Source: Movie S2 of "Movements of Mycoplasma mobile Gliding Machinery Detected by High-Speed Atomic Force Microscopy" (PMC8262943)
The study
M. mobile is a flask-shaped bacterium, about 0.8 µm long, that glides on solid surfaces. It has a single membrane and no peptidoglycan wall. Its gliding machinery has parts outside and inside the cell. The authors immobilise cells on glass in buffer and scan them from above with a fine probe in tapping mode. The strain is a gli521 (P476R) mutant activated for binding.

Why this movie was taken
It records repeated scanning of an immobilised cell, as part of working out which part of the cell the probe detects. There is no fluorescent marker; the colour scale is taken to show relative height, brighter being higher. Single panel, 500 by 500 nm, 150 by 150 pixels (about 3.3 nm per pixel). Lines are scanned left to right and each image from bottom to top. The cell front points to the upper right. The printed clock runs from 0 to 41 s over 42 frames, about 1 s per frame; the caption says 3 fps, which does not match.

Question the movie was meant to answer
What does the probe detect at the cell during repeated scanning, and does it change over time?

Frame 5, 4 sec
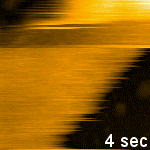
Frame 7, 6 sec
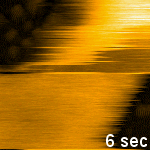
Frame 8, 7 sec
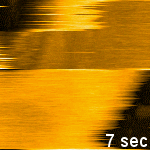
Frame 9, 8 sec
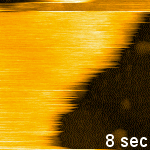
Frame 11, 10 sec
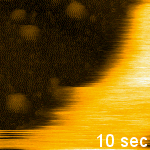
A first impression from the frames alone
The probe changes from a tall featureless surface to a lower layer with fine relief, as if repeated scanning conditions the cell. Seen: a smooth or streaky tall surface gives way first to a narrow low band (3 s), then to much of the front (17 s), then to almost the whole view (20-22 s). The low layer carries lengthwise relief that the tall one lacks and keeps its layout for about 20 s. The change is not monotonic: the tall state comes back at 8 s, 18 s and repeatedly after 28 s. Known: the cell has one membrane and no peptidoglycan, so a probe may press it onto stiff material beneath. Inference: repeated tapping lowers resistance (lost turgor, leakage or a detached membrane) until the probe rests on a firm layer, possibly internal machinery. The low state also replaces bare glass within single lines, so a tracking or set-point change must be excluded.

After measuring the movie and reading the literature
Probe accidentally removes a bacterium's upper membrane
In one movie of one wall-less bacterium scanned repeatedly with a fine probe, the tall cell surface gave way in stages to a lower textured layer; the authors already report this as chance loss of the upper membrane, although the change was less one-way than their account suggests.

Mycoplasma mobile has one soft membrane and no wall, so a tapping probe may press, pierce or strip its surface. The first reader saw a tall smooth surface give way to a lower layer with fine relief and proposed that repeated tapping conditions the cell. The evidence is one cell in one movie, and no force, error or dye channel exists to test cause.

The observation holds. Frames 1-2 show only tall cell and glass; a low band enters at frame 4, grows by frames 8 and 18, and fills nearly the whole view from frame 21. The relief is structure: a patch of frame 27 is recovered clearly in 16 of the 18 other frames from 24 to 42 (0.55-0.88 against a mirrored null of 0.30-0.40), is marginal in frame 30 and fails in frame 34. Frames 18-21 do not match it, so persistence is shown for about 18 s. Six tall frames are at null. The change is not one-way: frames 9-13 and half of 19-20 are tall, and a tall rim is back in 2 of 11 registered frames, 41 and 42.

Two cautions apply. The cell or window also jumps sideways: in frame 20 glass becomes low layer across one line, and registered offsets jump abruptly, so the early bands do not show one fixed spot sinking. And colour steps probably hide 2 nm relief on the tall surface; the authors see chains on intact cells after filtering.

A pure set-point change is unlikely, since glass, tall rim and low layer share the same lines in frames 8, 18 and 21, but it is not tested. Loss or displacement of the upper membrane fits best. Lost turgor, leakage and gradual conditioning are untested.

The paper already says this: it reports chance removal of the upper membrane in this movie, plots it in Fig S1C-D, likens the exposed layer to the jellyfish-like structure, and could not repeat it intentionally. None of four other movies opened shows the switch, though none is like for like. Unroofing for AFM is established in animal cells, and collision damage in HS-AFM is known.

What remains is small: the tall returns, lines that miss the glass in 3 of 11 registered frames, and a low layer near half height in 5 of 5 frames, where 18 and 257 nm would put it near the glass. That ratio assumes a linear palette; raw heights would decide. Fig S1C time labels also disagree with the movie clock early on.

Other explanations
1. Set-point, offset or feedback change without damage, about 12%. For: whole-line switches; glass not shown in some lines of 3 of 11 registered frames. Against: tall, low and normally dark glass coexist in the same lines in frames 8, 18, 21. Not tested: no per-line record; Methods give only general settings.

2. Intact cell reversibly pressed onto internal machinery, about 12%. For: tall returns; low layer near half height in 5 of 5 frames. Against: low layer almost continuous from 20 s with a sharp front outline; the paper reports a 239 nm drop.

3. Cell or scan window moving sideways, about 6% as the whole cause, likely as a contributor. For: checks. Against: a shift alone does not create a second level inside the cell outline. Whether cell or window moved is undecided.

4. Display scaling: excluded as sole cause, since both levels coexist within single frames, but it limits relief visible on the tall state.

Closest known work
PMC8262943 (opened): nearest; the same event in the same movie, reported as membrane removal. Left over: only the returns, the lines that miss glass and the level ratio, all from one cell.

PMC4895337 (passages opened): deliberate unroofing by sonication for AFM of the cytoskeleton; same exposure of the cell interior, but animal cells and not by the probe.

PMC4348644 (passages opened): says cantilever-cell collision in HS-AFM often severely damaged cells in long imaging; no unroofed layer.

PMC6935860 (passages opened): cryotomography of the M. mobile jellyfish-like structure, 28 tentacles with 31-32 nm repeat; no AFM.

PMC8406192 (passages opened): HS-AFM of isolated particles, not unroofed cells.

PMC8032717 (listing only, not opened): AFM needle penetration of cells.

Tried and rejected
Deciding whether the cell or the window moves by matching glass bumps: no bump shared between lower-right and upper-left glass; several matches failed (for example frames 6 to 7 lower right 0.59 at an implausible offset, 7 to 8 upper left 0.35, 11 to 12 0.46, 12 to 13 0.33), so undecided. Fixed brightness thresholds were unreliable because of frame-wise display scaling. Relief orientation was dominated by scan-line noise in the tall state. Search for the switch in S1, S3, S4, S5: none. S6 and S7 not opened.

